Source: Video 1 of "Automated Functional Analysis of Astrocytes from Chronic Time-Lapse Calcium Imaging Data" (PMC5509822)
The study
The authors built software (FASP) that finds regions of astrocytes with their own calcium time course in time-lapse recordings, and tested it on synthetic data and on cultured human and rat astrocytes.

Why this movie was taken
It is the example recording of human astrocytes derived from induced pluripotent stem cells, in culture. The text suggests the line is from Down's syndrome and the activity spontaneous, but the caption states neither. Cells carry the calcium sensor GCaMP6 (green pseudo-colour, brighter when calcium rises; resting brightness also depends on sensor level), delivered by lentivirus three days before confocal imaging. Left: the input recording. Right: the same recording with red outlines around the regions the software detected; the outlines are analysis output, not a stain. Each panel is about 512 by 512 pixels. Methods give a 2 s interval between images; no clock or scale bar is visible in the frames supplied.

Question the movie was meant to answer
Where and when does calcium signal change in these cells, how does any change develop across space, and how do the outlined regions correspond to it?

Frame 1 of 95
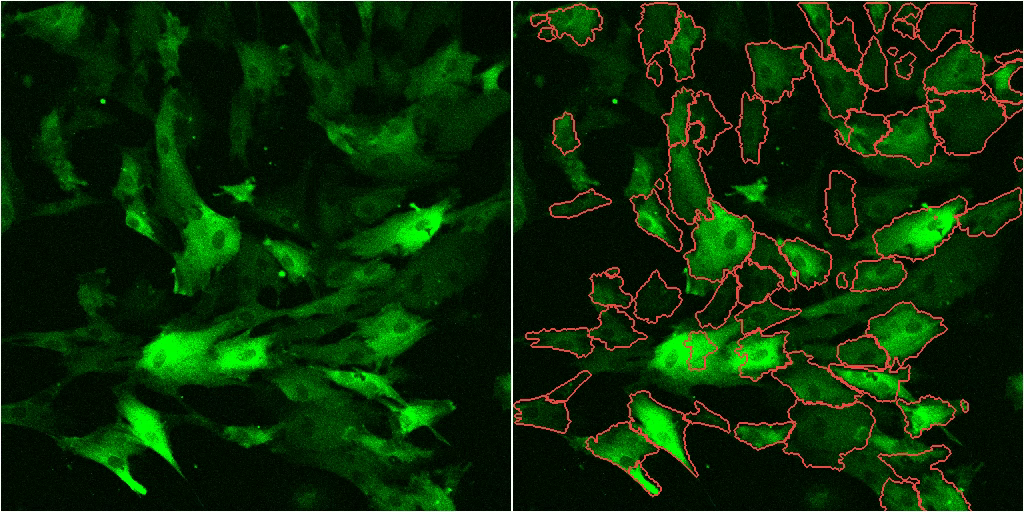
These are human astrocytes grown from induced pluripotent stem cells, spread as flat polygonal and spindle-shaped cells whose edges and processes touch or overlap, with bare gaps between some of them. In astrocytes generally, cytosolic calcium is kept low by pumps that return it to the endoplasmic reticulum or expel it. Receptor activation produces IP3, which opens ER channels, and calcium promotes its own further release, so a rise can spread through a cell. It may reach neighbours through gap junctions or released ATP. GCaMP6 reports such rises, and the recording asks which cells, or parts of cells, show them and in what order.

At this moment the cells differ widely in GCaMP6 signal: an adjoining pair at the lower centre and a few spindle cells are intense, while many spread neighbours are faint. Lentiviral delivery gives uneven sensor levels, and cell thickness adds to this, so one frame cannot say who has raised calcium. Many nuclei appear as darker ovals, consistent with a mostly cytoplasmic sensor.

The outlines, already present, probably summarise activity across the whole recording. They enclose many dim cells, yet omit a bright small branched cell and much of the brightest pair, so detection does not simply follow resting brightness.

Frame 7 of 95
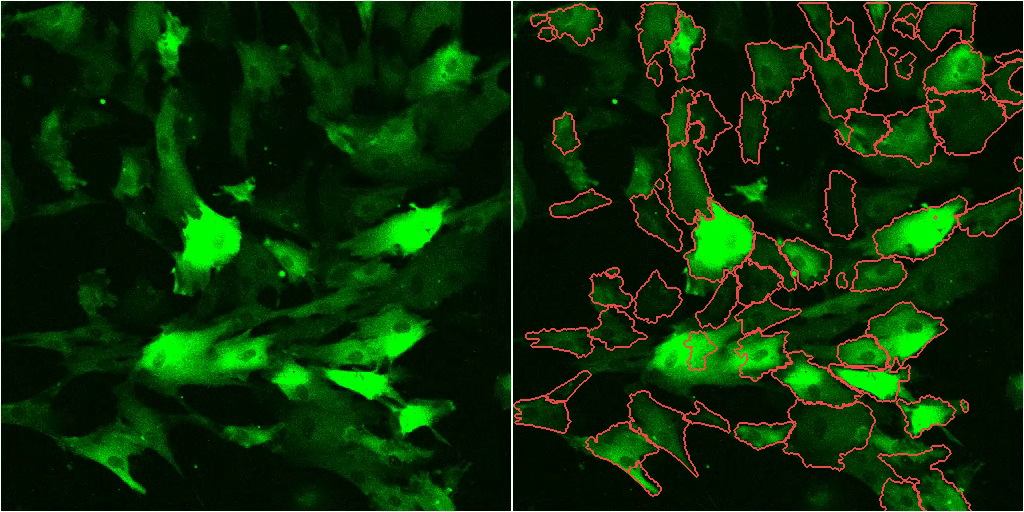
The astrocytes are firing calcium rises cell by cell, some as waves within single cells. In the large polygonal cell near the centre, GCaMP6 brightens first at its upper edge, then sweeps through the body within about 6 s, while the elongated neighbour above and its lower foot stay dim. That speed fits regenerative release from ER stores, probably through IP3 receptors.

At lower right, several neighbouring cells light up one after another over roughly 10 s, the last nearest the bright pair. This could be ATP or gap-junction spread, but distant cells at the top fire too, so independent timing remains possible.

Other cells are recovering: the intense lower-left spindle falls to a dim level within seconds, so much of its initial brightness was calcium, presumably since pumped away. The bright pair barely changes, consistent with high sensor level. The central wave largely fills its own outline, and adjoining outlines at lower right rise at different times.

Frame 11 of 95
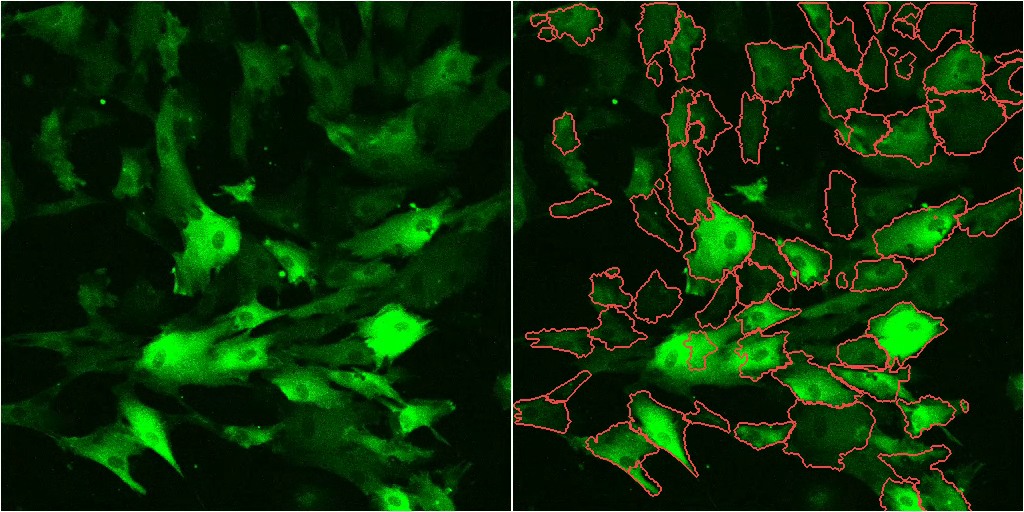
The astrocytes now separate into rising and recovering cells, as each runs its own calcium cycle. In the polygonal cell at right, GCaMP6 signal starts at the lower edge and crosses to the upper one over about 6–8 s, then stays high. The cell just right of the bright pair, which began at its pair-facing end, is full by about 4 s after its start and is fading by the end. The central cell, the foot of the triangular cell and the elongated right-hand cell also decline over several seconds, presumably as pumps clear calcium after release subsides; sensor unbinding may add some lag.

New rises begin in a small cell above the pair, then in the lower-left spindle, which lies across a bare gap from the active lower-right group. A dim cell touching the polygonal one does not fire. Contact therefore seems neither necessary nor sufficient for activation, which weakens simple gap-junction spread; diffusing ATP or independent timing remains possible.

The polygonal and spindle responses largely fill their outlines, so these regions approximate whole-cell events and conceal the wave inside.

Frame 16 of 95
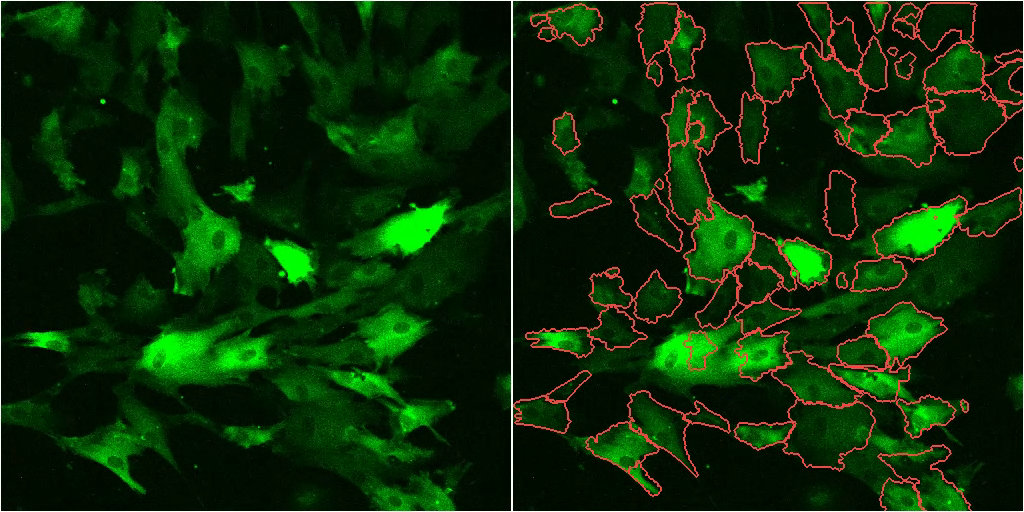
The astrocytes continue to fire singly, each on its own schedule, while earlier responders recover. In the small tapered cell beside the central cell, calcium rises first in the broad lower end, then fills the narrow upper end over about 10 s, a slow wave. Later the elongated right-hand cell brightens from its upper end within about 2–4 s, while its lower tail lags, again suggesting release that starts at one site and recruits neighbouring ER channels.

Event lengths differ. A cell at the far left edge turns on within 2 s and spends about 6 s above half its peak, whereas the polygonal cell spends about 12 s. Cells may therefore differ in IP3 supply, store content or pump capacity.

The left-hand sequence, lower-left spindle, edge cell, then another spindle above, crosses bare gaps; diffusing ATP could link them, but so could coincidence. The central cell stays low as its small neighbour fires, and in the elongated cell a single outline covers parts that rise at different times.

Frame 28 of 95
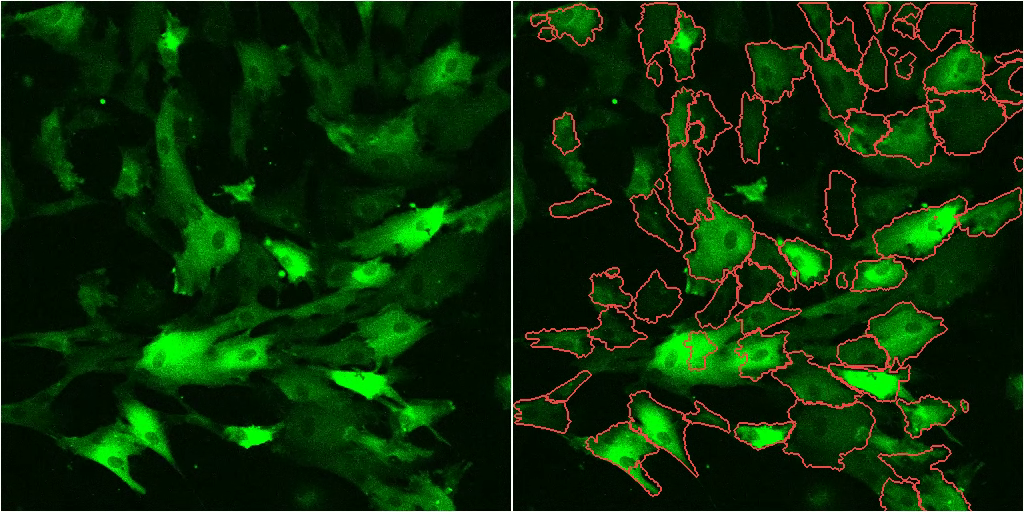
The astrocytes are now plainly oscillating, with repeated spikes rather than single discharges. The tapered cell at lower right brightens within about 4 s, falls back over 4–8 s, then flares again 22 s after its previous rise, the same interval as before, so it keeps a regular beat. The elongated right-hand cell also recovers and fires again, once more from its upper end, suggesting a persistent sensitive site, perhaps rich in IP3 receptors or receptor input. Between spikes, pumps probably refill the ER while IP3 receptors recover from calcium inhibition.

The triangular cell behaves differently: its body, quiet until now, brightens over about 8 s and stays high for at least 10 s, so it sustains release rather than spiking.

The cell beside the tapered one fires about 5 s after it, and the right-edge cell fires, from the end away from its neighbour, as the elongated cell fades. That start site argues against simple contact spread.

Not every rise fills a cell. In the long cell above the central one, signal stays in the upper tip for about 8 s and fades without crossing the body; a separate outline there captures this subcellular event.

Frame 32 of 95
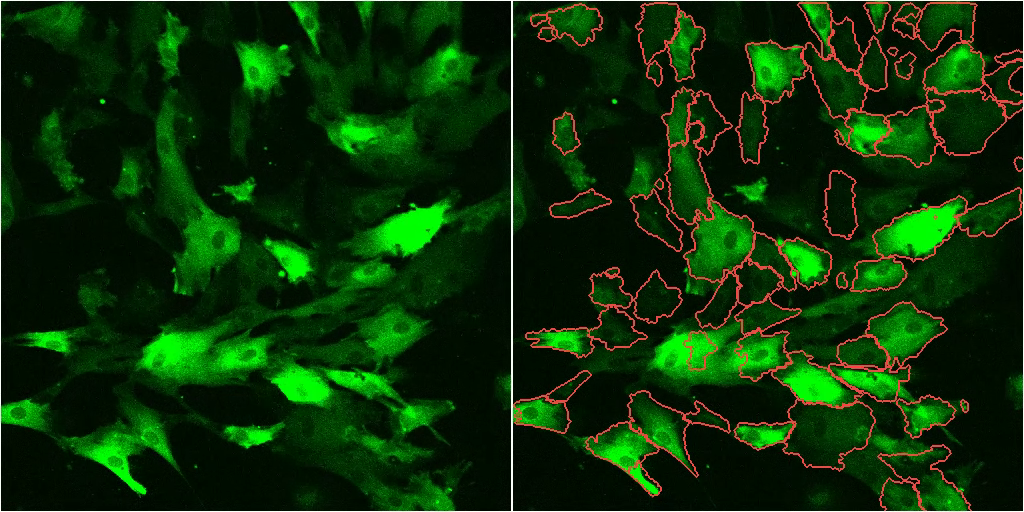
The lower-left spindle and far-left edge cell repeat their order: the edge cell again rises about 6 s after the spindle, as in the two preceding cycles. Diffusing ATP could carry this across bare gaps, but two cells with similar periods would also look linked. The spindle above lights up together with the edge cell this time, whereas its only earlier rise came several seconds later, so it does not keep a fixed place in the sequence. A cell on the far side of the field, many cell lengths away, brightens at the same moment, so synchrony alone is weak evidence for a local signal.

In the elongated right-hand cell, calcium rises from the already active upper end through most of the body within about 2 s, then stays high for at least 6 s while its lower tail lags. Its nucleus no longer stands out, probably because of saturation. In the triangular cell, high calcium reaches the lower part and the foot while most of its body is still high: a slow internal wave.

At lower right, the tapered cell's left-hand neighbour ignites from its far end, near the bright pair, filling in about 4 s. This again argues against direct contact spread. At upper right, one outlined area rises while the adjoining one stays dimmer, supporting their separation.

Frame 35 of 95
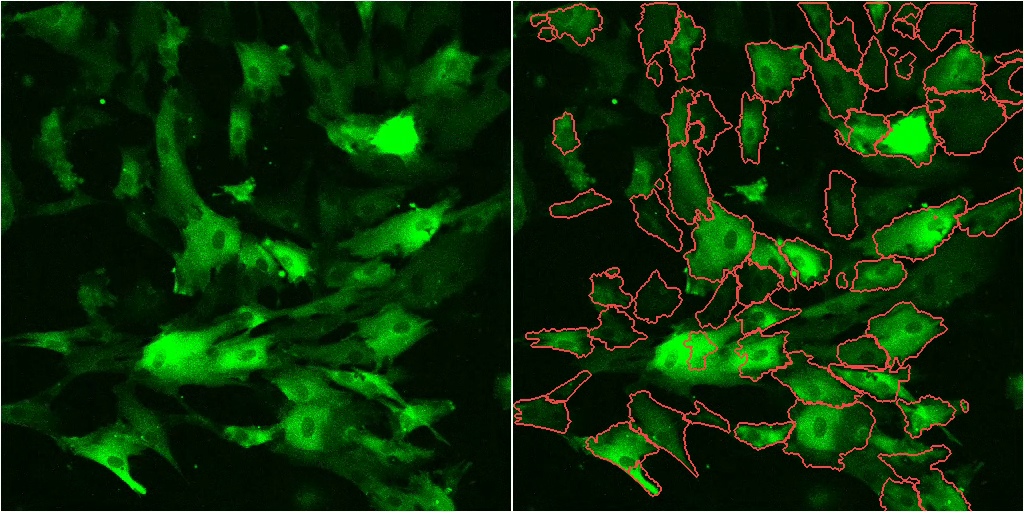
The astrocytes pass activity on unevenly: as some recover, others ignite beside them. At upper right, GCaMP6 signal fades in the first outlined area while its neighbour lights up in its middle, then fills to saturation within about 2 s. The order fits coupling, but the central start gives no clear sign of a front crossing the border. Either way, the two areas run on separate time courses, as their outlines imply.

At lower right, a broad, previously dim cell fires from its upper left, beside the cell touching it above, and spreads past its nucleus within 2–4 s, just as that cell and the small spindle at its left are declining. This start site is compatible with ATP or IP3 arriving at the contact, though the cell's own cycle could also explain the timing.

The elongated right-hand cell's nucleus reappears as calcium falls, supporting saturation earlier; its upper end recovers last. The two left-hand cells that rose together also fade together. New rises appear in the cell between the central cell and its small tapered neighbour, the small cell above the bright pair, and a narrow upper cell, too scattered for one travelling wave.

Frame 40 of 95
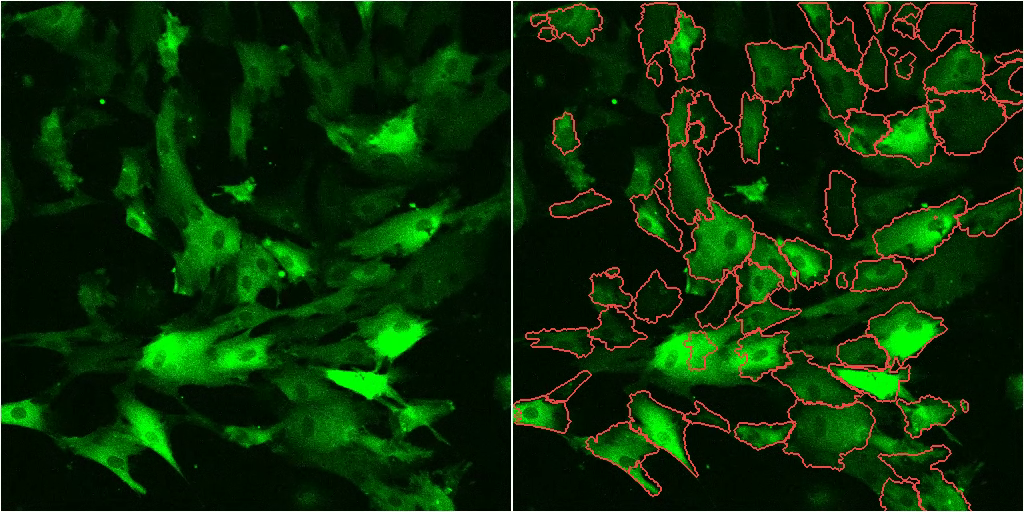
Individual astrocytes reuse their own start sites. In the polygonal cell at right, calcium again rises from the lower edge, about 64 s after its first wave from there, and reaches the lower half within 4 s while the upper body lags. The tapered cell just below saturates in one 2 s step almost as that edge begins to brighten. Local ATP or gap-junction spread could explain this, but the tapered cell is also exactly due, keeping its 22 s beat, and sampling is too coarse to show a crossing front.

In the broad lower cell, the high signal moves rightward as the left side recovers, a travelling release wave followed by clearance. The upper-right cell stays saturated for roughly 8 s before fading.

At lower left, the spindle fires on its own regular cycle of about 19 s, and the far-left edge cell follows about 4 s later, sooner than the 6 s of earlier cycles. The spindle above stays dim. A shrinking delay and a missing partner fit separate clocks at least as well as a relay.

Beside the central cell, signal appears in a lower adjoining area over about 4 s, after the upper one, a possible contact spread.

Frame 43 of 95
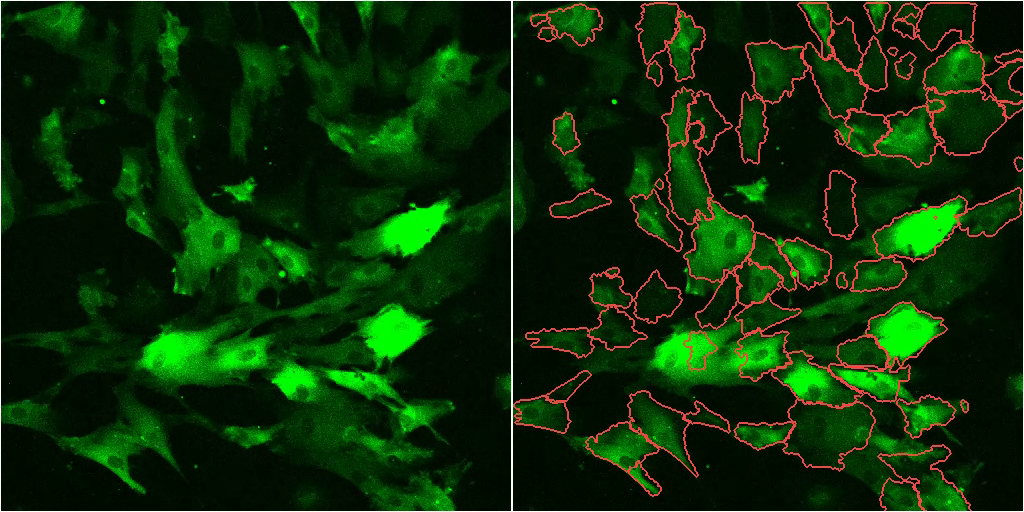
Calcium release is again starting at preferred sites within individual astrocytes. In the polygonal cell, the wave that began at the lower edge takes in most of the body within 2 s and nearly all of it by 4 s, then stays high. The elongated right-hand cell fires again from its upper end: GCaMP6 signal strengthens there and saturates within about 4 s, while the lower tail stays dim. A persistently sensitive release site would explain this.

The tapered cell below the polygonal one declines over the same 6 s. As it fades, its left-hand neighbour ignites within 2 s, at the end facing the bright pair, with its near side still dim. The order and start site repeat, but the delay does not: it has lengthened from about 4 s in the first cycle through 5 and 6 s to more than 8 s now. A signal relayed between them should keep a steadier delay, so this growing gap favours two cells with slightly different periods, perhaps weakly coupled.

The lower-left spindle, far-left edge cell and upper-right cell recover, presumably through calcium pumping.

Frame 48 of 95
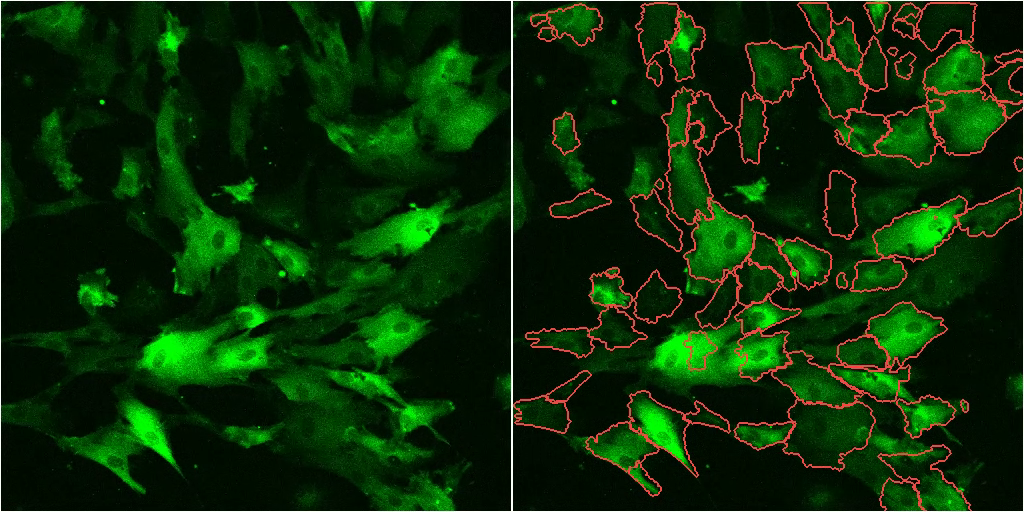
The astrocytes are completing calcium cycles that began at local sites. In the cell just right of the bright pair, release starting at the pair-facing end engulfs the whole body within 2 s, then subsides over about 6–8 s. The rise sweeps from one end to the other, but the fall comes at nearly the same time along the cell, so recovery is not a second travelling wave; pumps spread over the ER and plasma membrane could do this. Filling is much faster than recovery, as expected for regenerative release followed by pumping. The polygonal cell also recovers; the elongated right-hand cell stays saturated for about 6 s before its nucleus reappears.

The lower-left spindle fires again, from its upper part to its lower tip within about 2–4 s, on its steady 19 s cycle. The adjoining triangular cell is already back at its resting level, so its decline does not set the spindle's timing. At upper right, one cell brightens, then the larger cell touching it below rises gradually, about 5 s later, so contact spread is possible. Isolated rises near the top, at left and in the small cell above the pair still suggest scattered, independent starts.

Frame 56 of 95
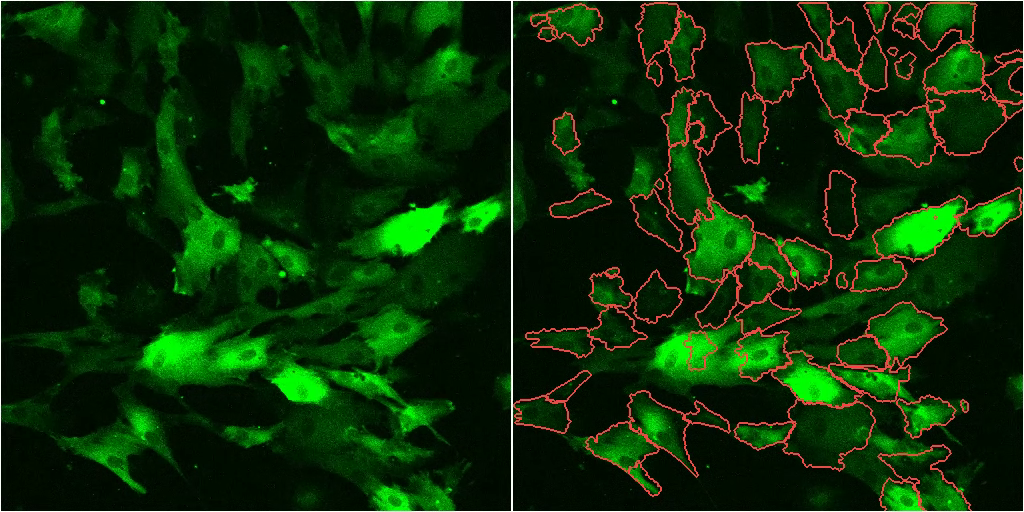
The astrocytes are starting new cycles from the same local sites. The tapered cell saturates within 4 s and stays high for at least another 4 s. As it fades, its left-hand neighbour ignites at the pair-facing end and fills 2 s later. The delay has grown again, to about 10 s from 4 s in the first cycle, because the tapered cell repeats every 22 s and its neighbour every 24 s. That drift favours separate clocks over a fixed relay. The polygonal cell does not fire beforehand, so it is not a required trigger for the tapered one.

The elongated right-hand cell saturates again from its upper end. The right-edge cell starts almost with it, at its outer tip, and fills within 2 s; earlier it fired as its neighbour faded. Start sites therefore persist while relative timing shifts, suggesting oscillators at most loosely linked.

Beside the central cell, the lower adjoining area now rises slightly before the upper one, the reverse of their first order, which weakens a one-way contact spread there. The far-left edge cell again follows the lower-left spindle, whose upper part then re-brightens. At upper right, one cell rises again while the larger cell below stays dim, so any transfer there is unreliable.

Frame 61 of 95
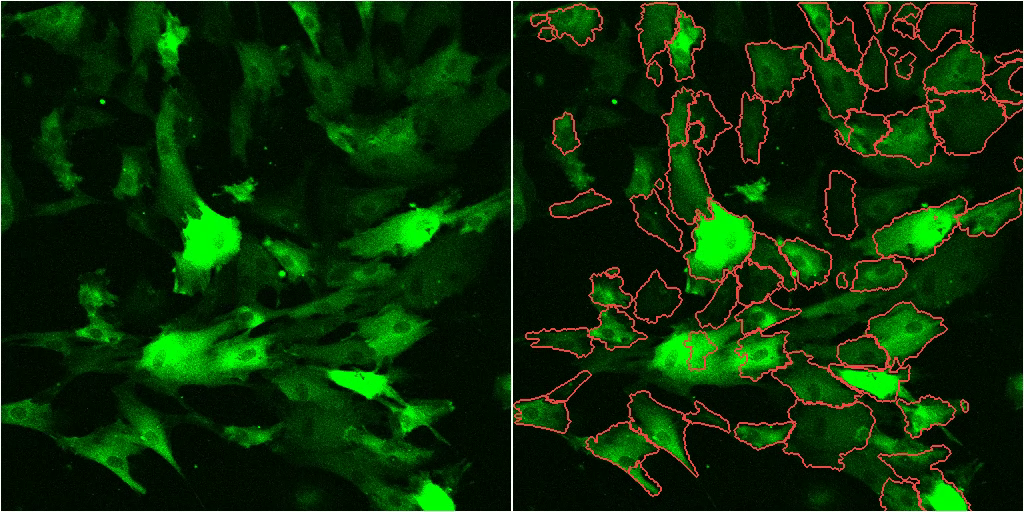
Astrocytes are recharging and firing again, and the central cell shows release spreading through most of its body. Its GCaMP6 signal rises on the left side, then crosses rightward to saturation over about 6–7 s, engulfing the nucleus late. The first wave began at its upper edge, so its start site may be less fixed than in other cells. The touching elongated cell above and its own lower foot stay dim, as before.

The cell right of the bright pair recovers over about 8 s, then the tapered cell brightens and saturates within 2–4 s. Having led earlier, it now fires as this neighbour subsides, yet it does so about 22 s after its own last spike. The alternation therefore follows from a regular beat and needs no trigger from the neighbour.

The lower-left spindle fills to its tip within 2–4 s, and the far-left edge cell follows within about 4 s. A small cell above, silent until now, lights up just before the edge cell; it is not the spindle that joined in earlier, so the left-hand sequence changes its members. The right-edge cell dims before its elongated neighbour, despite nearly simultaneous starts, suggesting different release duration or pump capacity. At the bottom right, one outlined area ignites as the adjoining one fades.

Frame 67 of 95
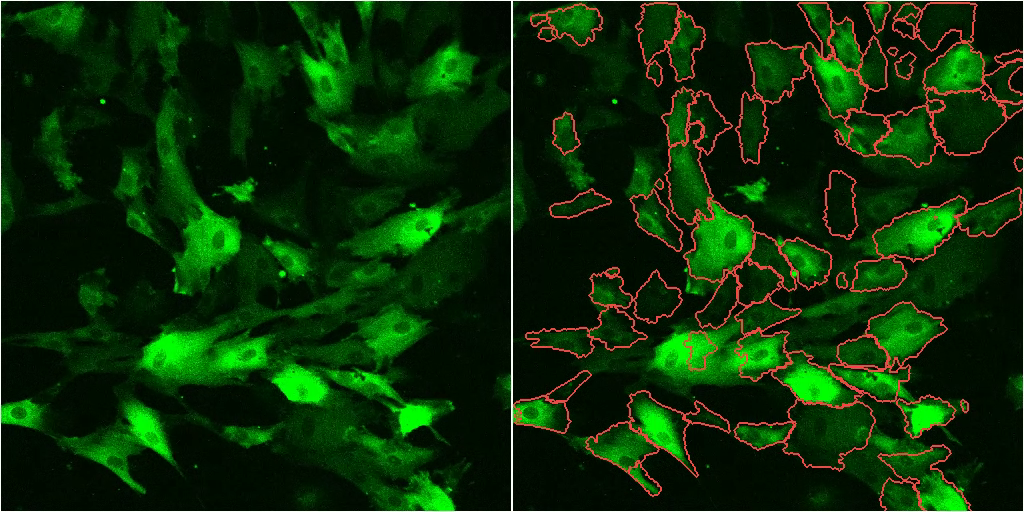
The astrocytes by the bright pair repeat their firing order: as the tapered cell recovers, its left-hand neighbour again ignites at the pair-facing end and fills 2 s later. The neighbour now rises almost 12 s after the tapered cell, half a cycle, against 4 s in their first cycle. Such a drift is what two oscillators with slightly different periods would produce, and the start site still fits a sensitive release region better than calcium crossing the contact. A small cell at the tapered cell's opposite end begins to saturate while the tapered cell is still high, then keeps filling for several seconds after it has recovered. Any shared signal therefore meets different thresholds or delays.

The central cell clears gradually over at least 8 s, its nucleus re-emerging as saturation ends. The elongated right-hand cell dips, then strengthens again at its usual upper end.

The lower-left spindle rises from its upper part, with the far-left edge cell only about 1 s behind; their gap was 6 s at first, so they too have drifted. The small cells above stay dim. At upper right, one cell fills from its upper end over about 6 s before an adjoining area brightens, so contact spread is possible.

